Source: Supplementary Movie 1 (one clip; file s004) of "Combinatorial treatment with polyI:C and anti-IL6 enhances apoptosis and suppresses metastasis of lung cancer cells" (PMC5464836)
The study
The authors treat human non-small cell lung cancer cell lines with polyI:C, a synthetic double-stranded RNA that is an agonist of the receptor TLR3, and test its effects on growth, survival, motility, migration and invasion.

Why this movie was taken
It is part of the scratch wound assay. A confluent monolayer in a 96-well plate was scratched with a 96-pin wound-making tool, then given polyI:C (10 or 50 µg/mL) or PBS (control), and imaged in an IncuCyte live-cell system. The movie set covers A549 and NCI-H292 cells; neither the file nor the frames say which line or dose this clip shows, or whether it is a control. Single panel, grey transmitted-light images without a described fluorescent marker. The flat blue area is an overlay on the cell-free gap, probably drawn by the analysis software. Images were reportedly taken every 30 min; the printed clock runs from day 0, 0:00 to day 1, 0:00. Scale bar 300 µm; field 1.43 x 1.79 mm.

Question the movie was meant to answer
How do the scratch gap and the cells around it change over 24 h in this condition?

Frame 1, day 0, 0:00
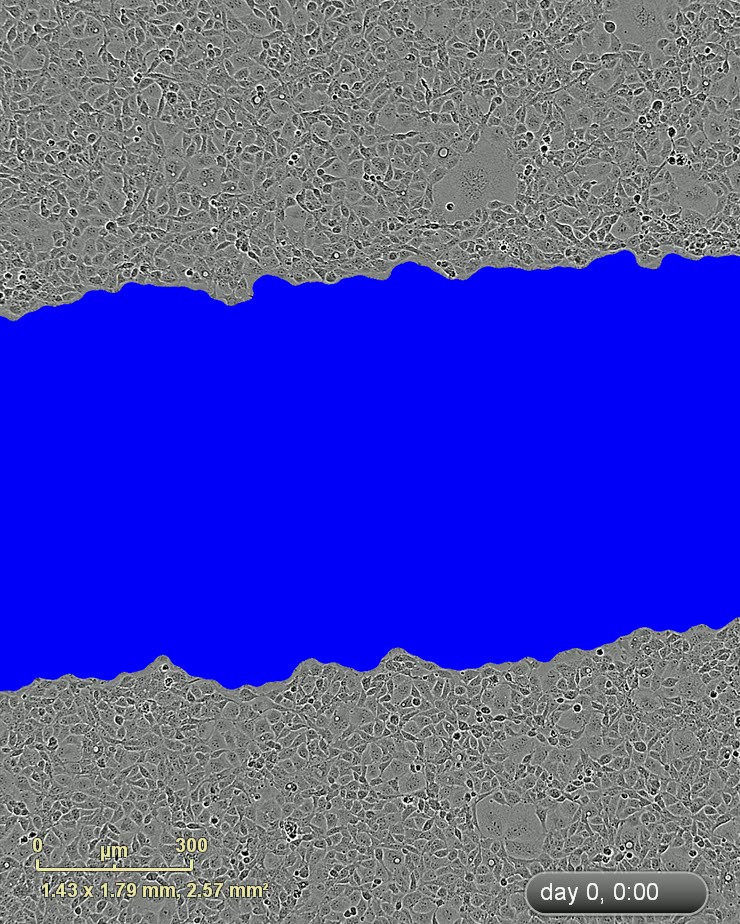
Two sheets of human lung carcinoma cells, A549 or NCI-H292, have just been parted by the scratch and now face each other across bare substrate. Carcinoma cells of this kind keep some epithelial adhesion, and in comparable monolayers, losing neighbours on one side releases the edge cells from contact restraint. Over hours they polarise, extend Rac- and Arp2/3-driven lamellipodia, grip the substrate through integrins and pull on the followers attached behind them, while division adds cells more slowly. The experiment asks whether TLR3 alters this programme: polyI:C engages the receptor in endosomes, and TRIF then signals to NF-κB and IRF3, which could shift motility, growth or survival through new gene expression. Whether these cells received polyI:C or PBS is not known.

At time zero the wound is fully open, about 700–750 µm across, with no cells resolved inside, although the overlay would hide very thin protrusions. Both fronts are only gently scalloped, as expected of a fresh cut, and no leader cells project from them. Behind them the cells are small, polygonal and tightly packed, so the monolayer is confluent. A few very large, flat cells are probably polyploid or multinucleate, and scattered round, refractile cells may be dividing, dying or loosely attached.

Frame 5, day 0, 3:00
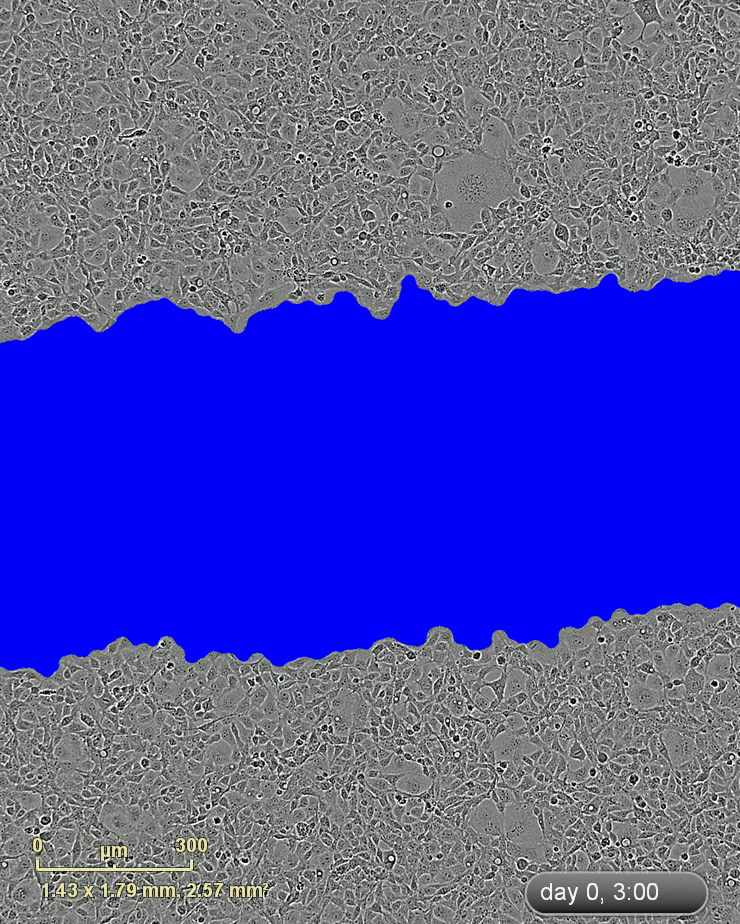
The cells bordering the wound have begun to spread and migrate into it, so both sheets are advancing as connected fronts. The gap has shrunk from about 740 to 655 µm, with each side gaining about 40–46 µm, or 13–15 µm per hour. Narrowing is already detectable within the first hour and quickens gently over the interval, from roughly 12 to 16 µm per hour per front, with no long lag. Division could add little in three hours, so spreading and crawling probably drive most of this advance.

The edge cells have broad, flat margins, consistent with actin-driven lamellipodia. Their advance is uneven: several small groups now form lobes with notches between them, perhaps early leader-led clusters, but no cells are seen breaking away. The giant flat cells deeper in the sheet have barely moved, so displacement is still concentrated near the wound. Scratching alone can trigger this response, so it does not reveal whether TLR3 was engaged.

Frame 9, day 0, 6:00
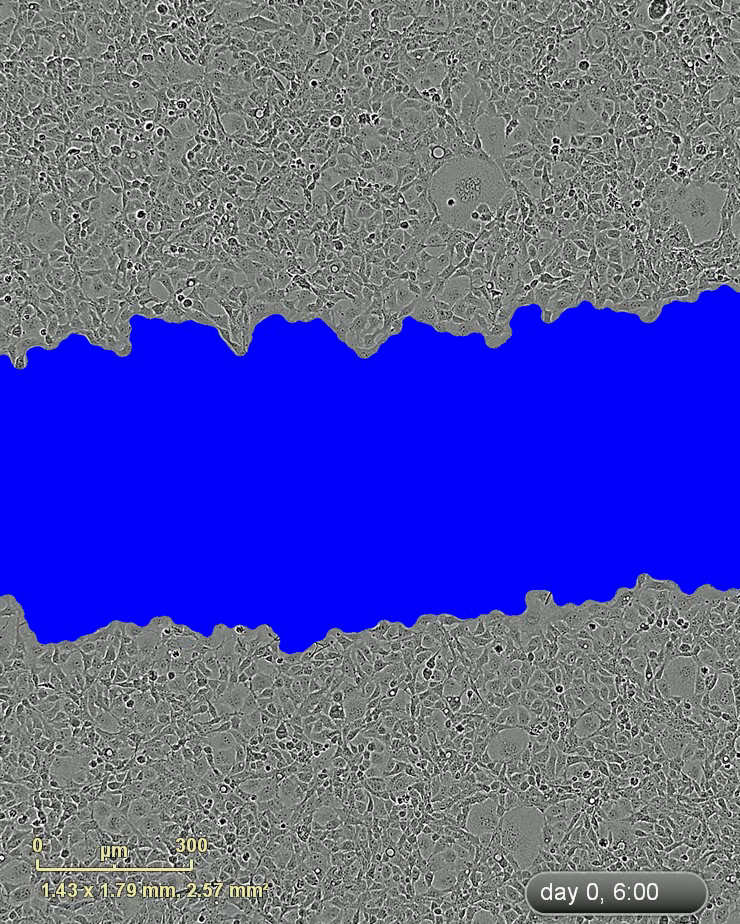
The two sheets keep closing the wound by collective migration, slightly faster than before. The mean gap falls from about 650 to 550 µm, so each front gains roughly 50 µm, or 15–18 µm per hour, and the advance is again fairly steady.

On the upper side, several lobes have matured into persistent, multicellular wedges. One tip has led since 3:00 and now trails elongated cells pointing toward the gap, while a neighbouring lobe broadens and advances. This fits leader cells pulling followers through cell–cell junctions, with Rac-driven protrusion at the tip, though no molecule is labelled here. The opposite front stays more even, as several of its small bumps merge into the advancing edge.

Cells at the margin look flatter and more spread than those behind, while the giant cells deeper in have hardly shifted. No widespread rounding or detachment appears. By now polyI:C could have changed gene expression, but without the matched control, neither the rate nor the wedges reveal whether TLR3 was engaged.

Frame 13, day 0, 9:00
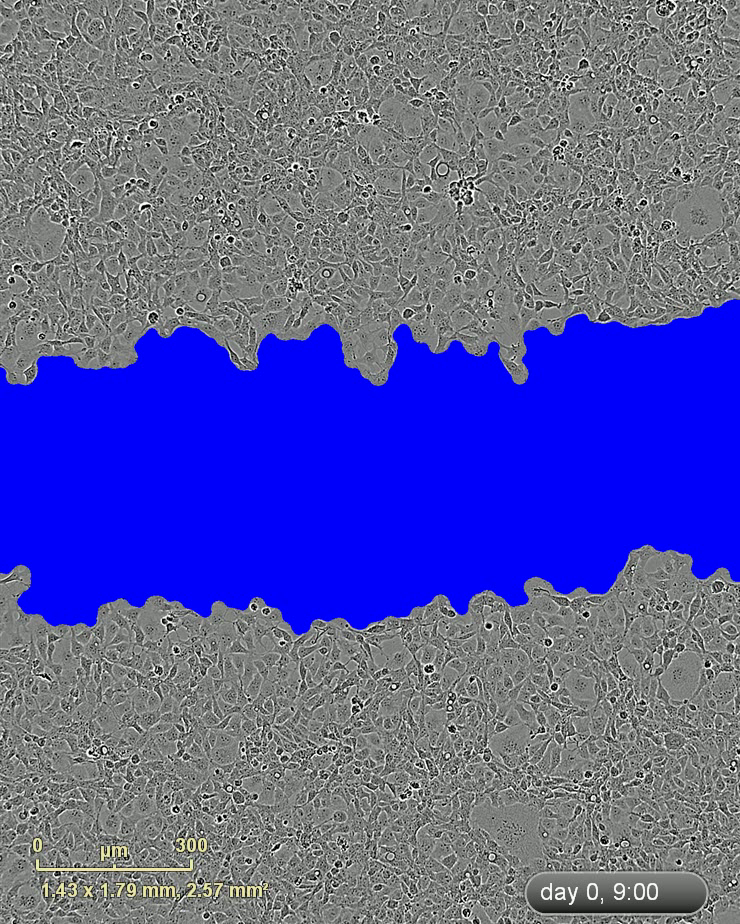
The carcinoma sheets keep migrating into the wound, but more slowly and unevenly. The mean gap falls from about 560 to 490 µm, so each front gains roughly 32 µm, or 11 µm per hour. On the upper side, persistent wedges gain roughly 30–70 µm and one narrows into a finger, while neighbouring arcs advance less. Elsewhere adjacent lobes fuse as cells fill the notch between them, and a broad lobe grows on the opposite front. Cells stay attached, consistent with leaders still towing followers through junctions.

Deeper in the upper sheet, the largest giant cell, which holds a cluster of many nuclei, enters what looks like mitosis. Its nuclei spread apart by 6:45, it rounds up on thin retraction fibres by 7:30, is almost spherical at 8:15, and by 9:00 has become a cluster of about ten bright, similar-sized spheres still attached in place. This order fits multipolar cleavage of a polyploid cell, but apoptotic fragmentation or death after failed mitosis is possible. Other giant cells stay flat. TLR3 can trigger caspase-8-dependent death in some cancer cells (PMC7073031), but polyploid cells also die or divide abnormally without it, so neither this event nor the slowing identifies the treatment.

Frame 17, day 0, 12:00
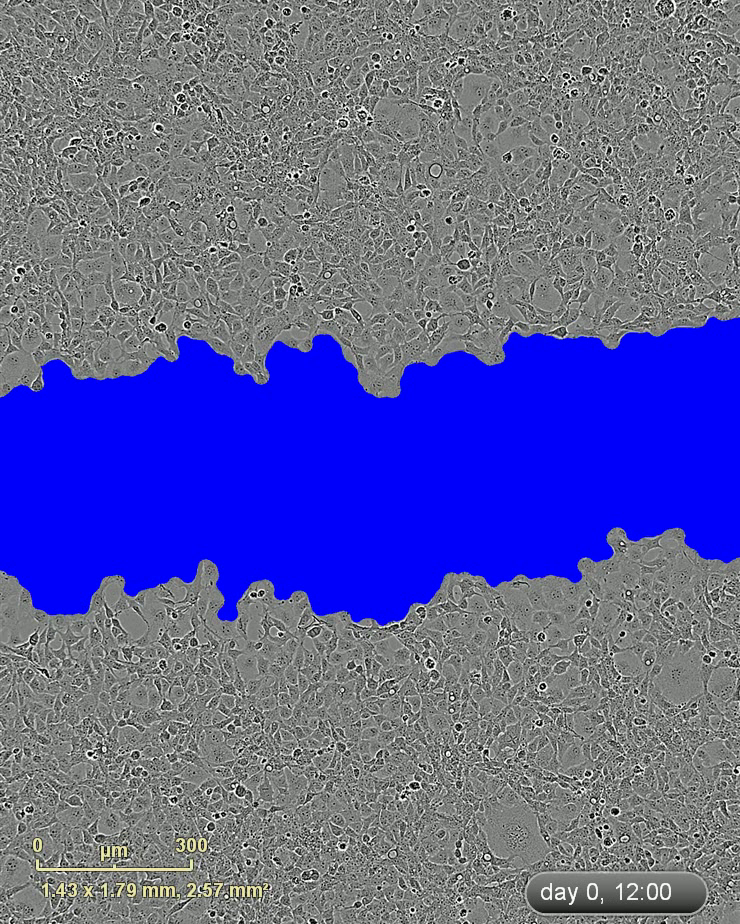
The carcinoma sheets keep closing the wound, but somewhat more slowly than in the last interval. The mean gap falls from roughly 490 to 440 µm, or 8–10 µm per hour per front, and leadership is changing. The narrow finger on the upper front vanishes within 45 minutes while the lobe beside it persists. Its cells probably lost grip and recoiled, although the overlay could hide a thin or detached cell. The largest wedge gains about 25 µm by 9:45, then its tip stalls while cells fill the flanks and broaden it, as if followers were catching up with their leaders.

The opposite front sends out new small projections, but one deep arc barely moves. Cells there lie along the margin, perhaps under contractile actin tension rather than protruding.

The cluster left by the rounded giant cell flattens back into the sheet. Its spheres are still distinct at 9:45, partly spread at 10:30, and by 12:00 replaced by a flat patch with many small, nucleus-like bodies. This re-spreading favours multipolar division, perhaps with incomplete cytokinesis, over death; in other cultured cells multipolar daughters often fuse back into multinucleated cells (PMC4891019). Cell borders are unresolved there, so cleared fragments are not excluded. Treatment remains undetermined.

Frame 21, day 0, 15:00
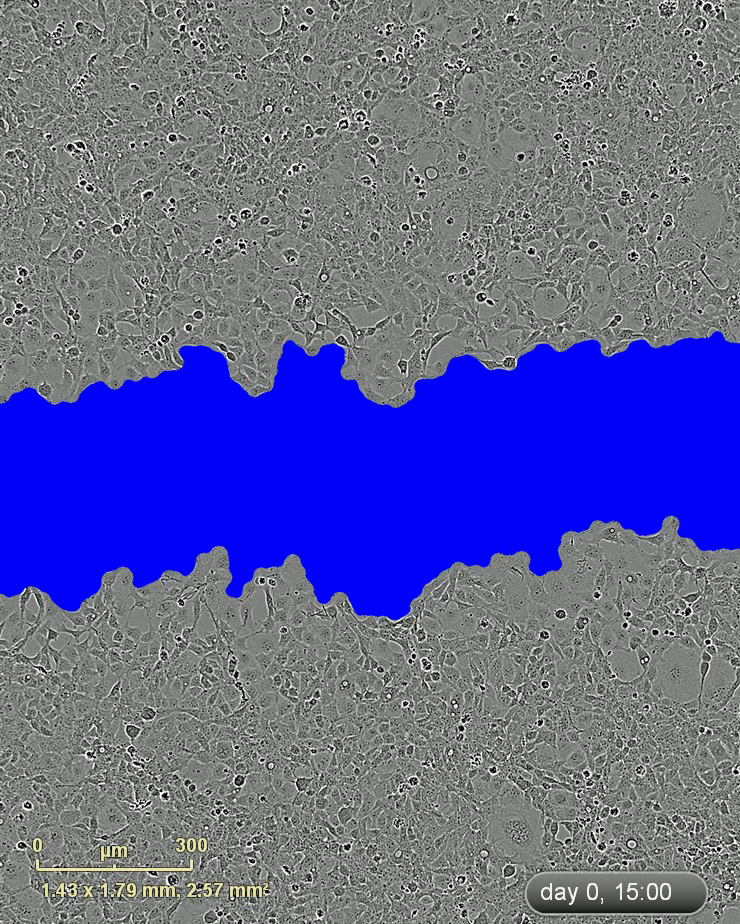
The two sheets are still closing the wound collectively, at nearly the same pace, as single-file advances fail and broad groups hold their ground. The mean gap falls from about 440 to 390 µm, or roughly 8 µm per hour per front.

On the upper front, a narrow projection carrying a rounded, refractile cell grows from a small lobe. Its tip reaches about 50 µm farther into the gap by 14:15, most of it by 12:45, and then bends sideways along the wound. By 15:00 it has lost most of that gain, and a rounded, tailed cell sits at the margin. Probably its adhesions failed and actomyosin tension reeled it back, which supports the recoil suggested for the earlier finger, although thin remnants could be masked. The multicellular wedges, with more cells gripping substrate, keep about 20–30 µm.

The opposite front also loses about 45 µm locally while the adjoining arc fills, and stretched cells there leave small openings, suggesting tension. Its deep arc still barely moves.

Rounded cells seem somewhat commoner behind both fronts; mitosis and death cannot be separated, so treatment stays undetermined.

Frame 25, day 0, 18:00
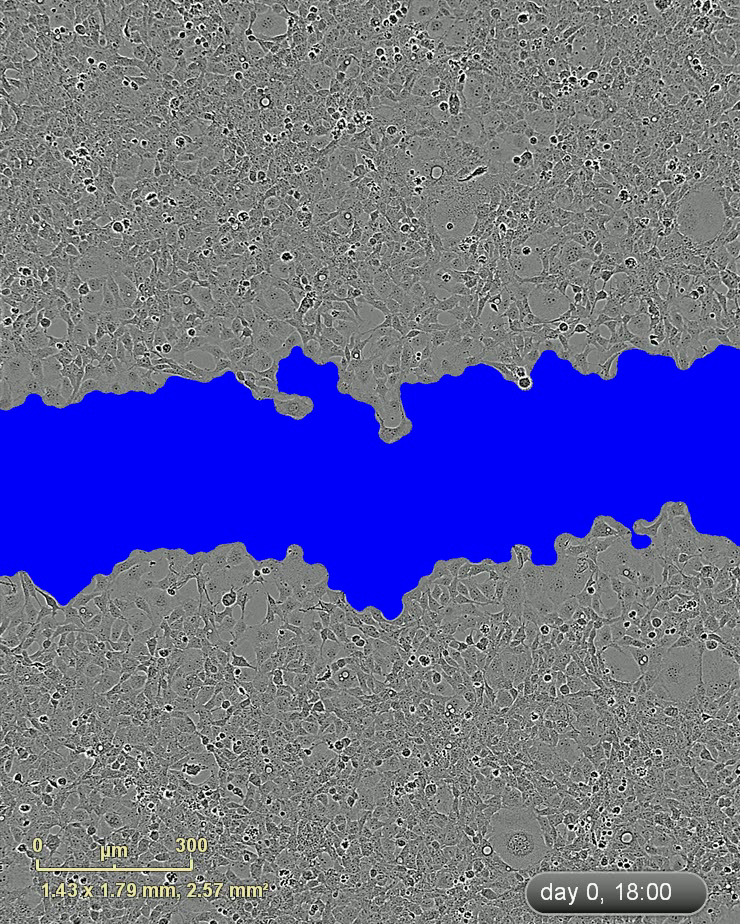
The carcinoma sheets keep closing the wound at about the same pace, the mean gap falling from roughly 390 to 345 µm, or about 8 µm per hour per front, by pairing leader bursts with infilling.

The upper front's largest wedge narrows into a finger led by a few flat, spread cells. Its tip gains about 60 µm by 16:30, then nearly stalls but holds, probably because its broad base supplies followers and anchorage. So narrow shape alone does not doom an advance. Beside it, cells fill a notch by 17:15, and a large cell at the next wedge's tip first protrudes, then turns sideways along the wound, as though it were repolarising. The rounded cell that recoiled earlier probably extends again, reaching farthest near 17:15, and is pulled back by 18:00, which supports weak adhesion.

On the opposite front, lobes merge and the stretched-cell openings there close. The deep arc's base remains fixed while its flanks converge.

Farther back, rounded cells become clearly commoner on both sides, through mitosis, extrusion or death. Beside the site of the earlier giant-cell cluster, a very large flat cell with a central nuclear group is sharply outlined by 16:30, perhaps re-formed from that cluster. Nothing here identifies the treatment.

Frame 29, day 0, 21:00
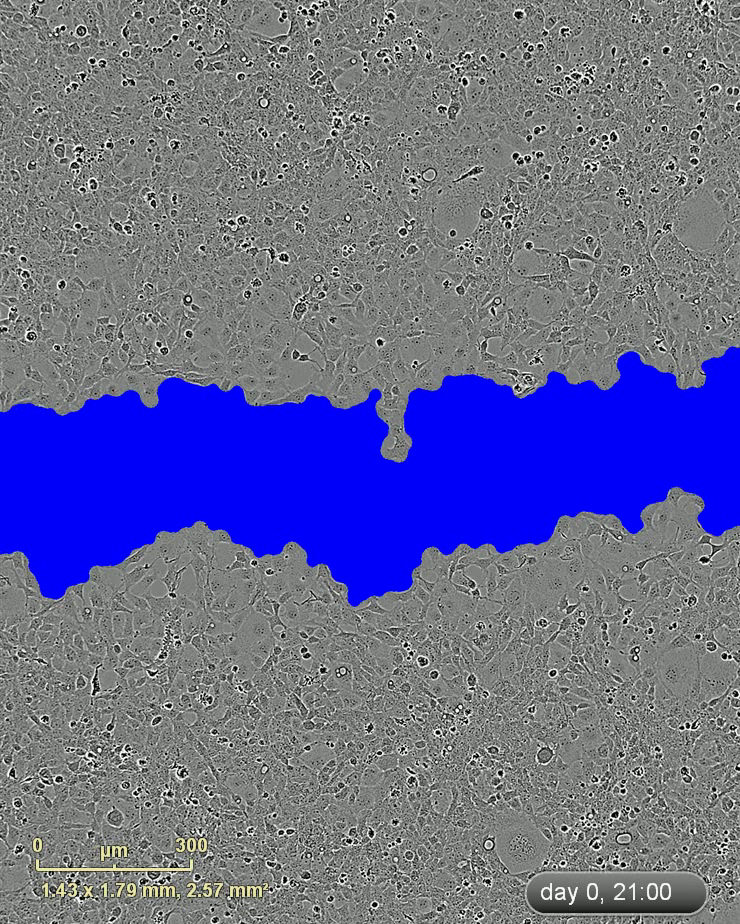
The carcinoma sheets keep closing the wound at nearly the same pace, the mean gap falling from about 345 to 300–305 µm (7–8 µm per hour per front), now largely by filling recesses.

On the upper front, the large sideways-turned cell first draws back. Between 19:30 and 20:15 the notch beside the main finger then closes abruptly, leaving elongated cells along its new margin. That is fast for crawling alone, so the flanks probably bridged it, perhaps helped by edge contractility, although the overlay could hide earlier thin protrusions. The finger gains about 35–40 µm, mostly early, and its tip forks and bends as if protrusion were changing direction. It holds even as its neck narrows, so a broad base is not essential to its stability. Flat cell margins now surround the rounded cell that had recoiled.

On the opposite front, the deep arc's base finally advances about 25 µm. A refractile cell rounds at the margin by 20:15 and is gone by 21:00, with the edge restored: possibly mitosis and re-spreading, possibly detachment. Treatment remains undetermined.

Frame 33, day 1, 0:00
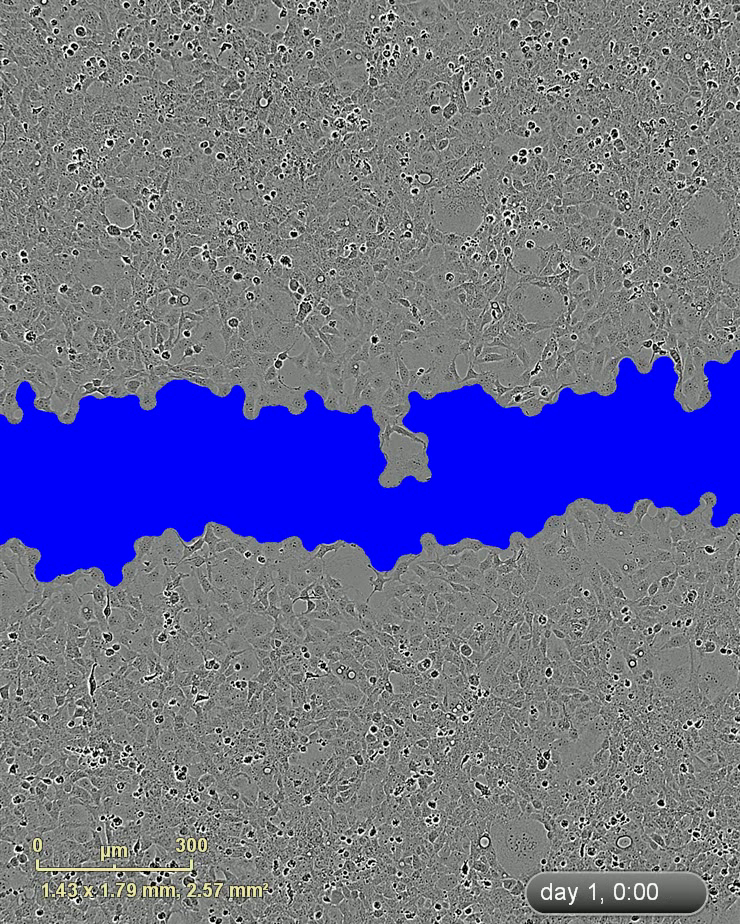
The carcinoma sheets are still closing the wound, perhaps a little more slowly, and leave it open at 24 h. The mean gap falls from about 300 to 265 µm (roughly 6 µm per hour per front), so about 64% of the original width has closed.

The main finger extends about 40–50 µm, mostly between 21:45 and 22:30, then widens sideways more than it lengthens. Its cells surround a smooth patch, either a very thin lamella or enclosed bare substrate. Paired round cells appear at its neck by 23:15 and are replaced by elongated cells by 0:00, probably daughters re-spreading after division, though detachment is possible.

On the opposite front, the deep arc fills by about 70 µm, much of it abruptly after 23:15. The smooth area left there suggests thin spreading or bridging, so the measured closure may include uncovered substrate. A nearby lobe recedes as its notch fills.

Rounded cells keep accumulating deep behind both fronts, and in this interval more behind the opposite front than the upper one, while those next to the wound stay sparse. Mitosis, crowding or death could explain this, so treatment remains undetermined.

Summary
Scratching frees the edge cells of two carcinoma sheets from contact, and they migrate into bare substrate while still joined to their followers. In comparable epithelia, Rac- and Arp2/3-driven lamellipodia and integrin grip drive the edge, and junctions transmit the pull backward; none of these is labelled here.

The gap starts about 740 µm wide and narrows within the first hour. It reaches about 560 µm at 6:00, 440 at 12:00, 345 at 18:00 and 265 at 24:00. Each front therefore slows from roughly 15 to 6–7 µm per hour, and the two contribute about equally. Spreading and crawling probably dominate early, with division contributing later.

Wedges emerge by 6:00. Some slender projections recoil (9:00–9:45, 14:15–15:00, 17:15–18:00), whereas the main multicellular finger persists from 16:30 to 24:00. Elsewhere, lobes merge and notches fill, sometimes abruptly (19:30–20:15, after 23:15), suggesting bridging. Deep behind both fronts, rounded, refractile cells become two- to threefold commoner by 24:00, mostly after 15:00.

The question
The movie answers this partly. In this condition the gap closes by about 64% in 24 h but does not seal. The 0:00, 6:00, 12:00, 18:00 and 24:00 frames show steady narrowing, fastest in the first 6 h. Edge cells flatten and enlarge, the fronts become irregular, and sheets advance collectively, with no clear single-cell escape. Rounded cells accumulate behind them, so the monolayer's state also changes.

Two other clips of the set, with similar-looking cells and the same clock, close about 80% and 73% in 24 h, so this is the slowest of the three. The authors report that polyI:C slows closure, and a treated, perhaps high-dose, well would fit, but that is a guess: line, dose and treatment are unlabelled and each condition is one field. Closure rate also combines migration, division and loss, and the overlay may hide thin protrusions.

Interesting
1. Rounded cells accumulate mainly deep in the sheets, while their density within 150 µm of the wound hardly changes (24:00). The two faster-closing clips show the same pattern, and the fastest has the most rounded cells, so a polyI:C-specific cause is doubtful. Crowding-induced extrusion, mitosis or death could explain it. I am confident of the pattern, not the cause. Caspase-3/7 and phospho-histone H3 reporters, with PBS and TLR3-knockout controls, would test it.

2. The largest giant cell, already multinucleate, rounds up on retraction fibres by 7:30, becomes a cluster of about ten spheres by 9:00, and flattens back into the sheet by 12:00. A very large flat cell is outlined beside that site from 16:30. This favours multipolar mitosis, perhaps with failed cytokinesis and re-fusion, over death. Multinucleated cells in other cultures do this (PMC4891019). Confidence is moderate for division and low for the later cell being the same one; tracking with H2B and membrane labels would decide.

3. Slender projections retract while the multicellular finger survives even with a narrow neck. Follower number or adhesion may stabilise leaders more than shape does. Confidence is moderate, from few examples. Traction microscopy, E-cadherin depletion and laser-cutting the neck would test this.

